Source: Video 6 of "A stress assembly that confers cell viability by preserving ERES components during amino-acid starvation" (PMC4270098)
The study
The authors starve cultured Drosophila S2 cells of amino acids and examine what happens to the early secretory pathway, in particular to the proteins of the endoplasmic reticulum exit sites (ERES), where newly made proteins leave the ER in COPII-coated vesicles.

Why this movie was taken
It is the re-feeding part of the live imaging. Two S2 cells stably expressing GFP-Sec23 were kept for 4 h in Krebs Ringer Bicarbonate buffer, which contains glucose but no amino acids, then returned to complete Schneider's medium at 26°C (t = 0). The grey-scale signal is GFP-Sec23, an inner COPII coat subunit that marks ERES in normally fed cells. Single panel, both cells side by side, fluorescence microscope; 10 z planes 0.7 µm apart were recorded every 3 min. The caption says up to 66 min; this file has 21 frames, which at 3 min would be about 60 min, so the exact end time is unsure. No clock or scale bar is visible.

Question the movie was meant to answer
Does the distribution of GFP-Sec23 change after starved cells are returned to full medium, and if so how and when?

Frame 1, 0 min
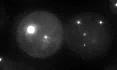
In a fed S2 cell, Sec23 cycles between the cytosol and the ER exit sites. There, Sar1-GTP recruits Sec23–Sec24 to the membrane, Sec13–Sec31 forms the outer coat, and Sec16 helps organise the site. Cargo leaves in COPII vesicles for the Golgi stacks, which in *Drosophila* sit paired with exit sites as scattered units; fed cells at the start of this study's starvation movie show one to two dozen resolvable GFP-Sec23 sites each. The starvation buffer does more than withhold amino acids: it also carries nearly three times the sodium of Schneider's medium, and later work found that both stresses together drive the S2 response (PMC8445602). Re-feeding removes both, and tests whether the coat's starved arrangement is reversible or is permanent damage.

After 4 h in the buffer, both cells hold GFP-Sec23 in a few foci instead of many small exit sites. One cell has concentrated it in a single very large, round body and a smaller one with faint grains beside it, while its neighbour has about four compact foci. The rounded shape would suit a condensed store of coat protein; starved S2 cells are known to form one to five rounded, liquid-like "Sec bodies" (PMC10112967). Shape alone cannot exclude an aggregate, and saturation exaggerates the largest body's size. A diffuse cytosolic pool remains, brighter in the cell with the large body, which probably expresses more GFP-Sec23. That dose difference might also contribute to the body's size.

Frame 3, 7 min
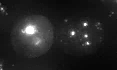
Within minutes of the return to full medium, the coat's starved arrangement begins to loosen, though the large stores remain. In the low-expressing cell, the four main foci persist while faint small GFP-Sec23 puncta appear, a few already at 3 min and more by 7 min, some beside the foci and others near the cell edge. These are probably exit sites recruiting coat again, with Sec23 drawn from the bodies, the cytosol or both.

In the other cell, the smaller body first gains grains, then gives way to a loose, elongated patch, while the large body acquires ragged projections. This suggests material is being released or rearranged, which would fit a reversible store better than an inert aggregate. The large body has not shrunk; it looks slightly broader at 7 min than at 0 min, and its saturation would hide modest loss. All four foci of the low-expressing cell brighten at the same time, the dimmest two more than twofold. This is more likely sharper focus than sudden coat gain, so some of the new puncta may have been revealed rather than newly formed.

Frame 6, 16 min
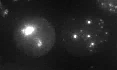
The re-fed cells keep redistributing their coat, but slowly: small GFP-Sec23 sites persist and multiply modestly while the big stores remain. In the low-expressing cell, the edge cluster seen at 7 min is still there, and further puncta appear along that side and around the lowest focus. Persistence at the periphery suits sites anchored to ER better than drifting debris, though without an ER or Golgi marker their identity as working exit sites is unproven. The four foci show no clear loss, so these puncta need little Sec23, or draw on the cytosol.

In the high-expressing cell, the large body loses its round outline and becomes oblong and ragged by 13 min. A relaxed droplet would stay round, so it is probably being remodelled or partly dispersed from its surface, although rotation could contribute. The smaller body resolves into bright grains at 10 min, then looks more compact. Its faintness at 7 min was therefore probably partly focus, and its granular breakup is better supported than net loss.

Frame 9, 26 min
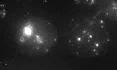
The coat stores now begin to give way, and the high-expressing cell joins its neighbour in making small peripheral sites. Between 16 and 26 min its large body becomes about a fifth smaller in outline and loses about a quarter of its saturated core, while it grows a ragged fringe, with a granular cluster beside it from 23 min. The smaller body has opened into a chain of grains by 20 min, and puncta appear near the cell edge, one at first, then several. The cytosolic haze fades, so cytosolic Sec23 may also be feeding these sites, though bleaching could contribute.

In the low-expressing cell, small puncta become more numerous, while the stores respond unevenly. The uppermost focus dims and spreads at 23 min, then is only a faint smear at 26 min, while the other three stay compact and dim only slightly. A smear of this kind fits a body that has moved out of the imaged depth at least as well as one dissolving, so it cannot yet be counted as lost. The edge cluster nearby tightens into a brighter punctum plus a fainter one, through coat recruitment, merging or simple overlap.

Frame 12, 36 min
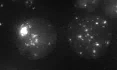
The low-expressing cell is approaching a fed-like pattern, with its coat spread over many exit-site-sized puncta. From 33 min, GFP-Sec23 marks roughly twenty or more across the cell, while two of the original foci lose their dominance: the central one fades by about half from 26 min to match its neighbours, and another fades by about a third, elongates and gains a small companion. A third, the lowest, hardly changes, so the stores do not empty in step. This probably reflects transfer from stores to exit sites, although sharper focus may reveal some puncta. The uppermost focus, a smear at 26 min, is dimly visible at 33 min and a compact punctum at 36 min, so its absence was probably largely focus.

The high-expressing cell lags. Its smaller body and the granular cluster open into curved strands, then a loose field of grains. The large body's fringe resolves into separate pieces around a core that is still saturated but shrinking, with an outline roughly 30% smaller than at 26 min. This favours gradual, piecemeal disassembly over uniform dissolution. A bigger store with less surface for its volume would empty more slowly, but two cells cannot establish that.

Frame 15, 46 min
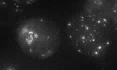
The high-expressing cell's last big coat store keeps shrinking, while its neighbour settles into a dispersed pattern. The large body is still saturated at 43 min, elongated with a short tail, and its outline is about a fifth smaller than at 36 min. At 46 min only a dim smear marks its place. This is poor evidence for sudden dissolution: the body also blurred at 40 min and sharpened again by 43 min, a broad haze stays around the smear, and the cell's total signal drops only slightly. The body has therefore probably moved partly out of the imaged depth, on top of a slow loss of coat from its surface.

Nearby, the loose grains gather into curved strands and a ring-like cluster instead of scattering. These could be store remnants or exit sites crowded on a local patch of ER; even in fed cells of this line, GFP-Sec23 sites can crowd along one side. A few peripheral puncta persist, and two mark the far edge at 46 min.

The low-expressing cell keeps roughly two dozen puncta of uneven brightness, with little net change, suggesting its redistribution has largely slowed.

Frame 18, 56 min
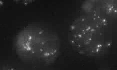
The high-expressing cell is now showing its coat in a more fed-like pattern, with sites well away from its old stores. The two faint puncta at the far edge at 46 min are not visible at 50 min, but a brighter group marks that edge by 53 min and is a row of several puncta at 56 min, with others scattered between. This may reflect exit sites recruiting Sec23. However, the group comes into view all at once, as the large body on the opposite side blurs, so the cell has perhaps rolled or tilted and revealed sites that were already there. Near the old stores, the curved strands keep breaking up and regrouping, and a crowded cluster still remains.

A compact bright core reappears in the smear at 50 min, so the large store had not vanished at 46 min. Only haze remains there at 53 and 56 min. The core is smaller and dimmer than the 43 min body, which fits continued shrinkage, but the haze could be light from a remnant outside the imaged depth.

The low-expressing cell stays dispersed. Its lowest bright puncta elongate or double, probably from splitting or sites lying close together.

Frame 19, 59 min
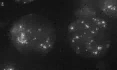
An hour after the return to full medium, both cells hold their coat mainly in small sites or grains, though the high-expressing cell's recovery is incomplete. No large saturated core is visible in that cell at 59 min. Only faint haze remains near its old position, which could be released coat or light from a remnant outside the imaged depth. Its crowded cluster persists as a curved band of GFP-Sec23 grains around a central strand. This could be a late store remnant or exit sites packed on local ER. At the far edge, the row of puncta stays but regroups, and faint pairs lie between, so the peripheral sites are not a one-frame flicker.

The low-expressing cell keeps its two dozen or so puncta with only local rearrangement, suggesting a near-steady distribution.

The starved arrangement is therefore largely reversible over tens of minutes, at different rates in the two cells. Reuse of stored Sec23 is likely, but new synthesis could contribute, and resumed secretion is not shown.

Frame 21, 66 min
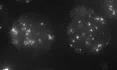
The high-expressing cell keeps breaking its stored coat into smaller pieces, but recovery is still unfinished at 66 min. The crowded cluster pulls apart by 63 min into an upper strand and a lower band of GFP-Sec23 grains, and by 66 min it is a looser chain of puncta across that side. At the adjacent edge, the haze gives way to a bright, two-part patch, so it was probably partly out-of-focus light from a remnant. That patch is much smaller than the starved body and is lumpy, which still fits shrinkage and fragmentation. At the far edge, the row of puncta becomes a ring-like group, then one compact patch, through clustering or overlap as the cell turns.

The low-expressing cell keeps about twenty scattered puncta, with only local shifts and brightness changes, consistent with steady exchange at exit sites. The coat's redistribution is thus reversible, and nearly complete within an hour only in the cell with small stores. In stressed mammalian INS-1 cells, Sec bodies likewise largely dissolve within an hour of relief (PMC10112967); this unusually large store takes longer, perhaps because of its size.

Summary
Sec23 normally cycles between cytosol and ER exit sites, where Sar1-GTP recruits it to build COPII vesicles. After 4 h in starvation buffer, both cells hold GFP-Sec23 in a few foci: about four in the low-expressing cell, and one very large round body plus a smaller one in the high-expressing cell (0 min).

After re-feeding, the low-expressing cell adds faint puncta from 3–7 min while its original foci persist. By 33–36 min it has about twenty or more puncta, and then only rearranges locally. The high-expressing cell lags. Its large body becomes oblong and ragged by 10–16 min, then shrinks gradually: its bright outline is nearly halved between 16 and 36 min, with fragments around a saturated core. Peripheral puncta appear from 20–26 min and are more prominent by 53–56 min, when cell movement may also reveal some. The saturated body is last seen at 43 min and a smaller core at 50 min, but a lumpy patch and crowded grains remain at 66 min. The coat is probably released piecemeal and reused at exit sites, with newly made Sec23 perhaps contributing.

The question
Yes: GFP-Sec23 changes from a few large foci to many small, scattered puncta. In the low-expressing cell this starts within minutes (3–7 min) and is largely complete by 33–36 min. In the high-expressing cell, the store is remodelled from 10–16 min, shrinks steadily from about 16 min and is fragmented by 36 min, and redistribution is incomplete at 66 min. Frames 0, 16, 36, 56 and 66 min show the sequence.

The movie clearly answers whether the distribution changes, but only partly when and how. Focus changes and saturation blur the timing. Without ER or Golgi markers, a cargo assay or an unfed control, it does not prove functional exit sites or transfer from the stores. Nor does it prove that amino acids were the trigger: the medium change also lowers sodium nearly threefold, and salt stress contributes to this response, although adding amino acids to the starvation buffer alone can reverse it (PMC8445602).

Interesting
1. Small puncta appear before the stores visibly shrink (7–16 min). Early sites may draw on cytosolic Sec23, whose haze fades from about 10 min. Moderately sure of the order, unsure of the source, because saturation hides small losses, bleaching could dim the haze, and sharper focus after 0 min may reveal some puncta. Test: photoconvert Sec23 in the stores and follow it, with and without cycloheximide.

2. The cell with the biggest body and brightest cytosol recovers more slowly. Store size or GFP-Sec23 dose may set the rate. Low confidence with two cells; neighbours at the frame edge cannot settle it, because only slivers of them are in view at 0 min. Test: measure expression, store volume and dispersal time in many cells, including cells with endogenously tagged Sec23.

3. The large body turns ragged and breaks into grains and curved strands (16–56 min) instead of shrinking as a smooth sphere. It may break up along ER membranes, or it may have lost its fluidity, although in this study's bleaching movie a half-bleached GFP-Sec23 body evens out again. Whether such bodies disassemble by dispersal or by fission is unresolved in mammalian cells too (PMC10112967). Fairly sure of the irregular breakup, unsure of the cause. Test: photobleaching during re-feeding, plus an ER marker and correlative electron microscopy.

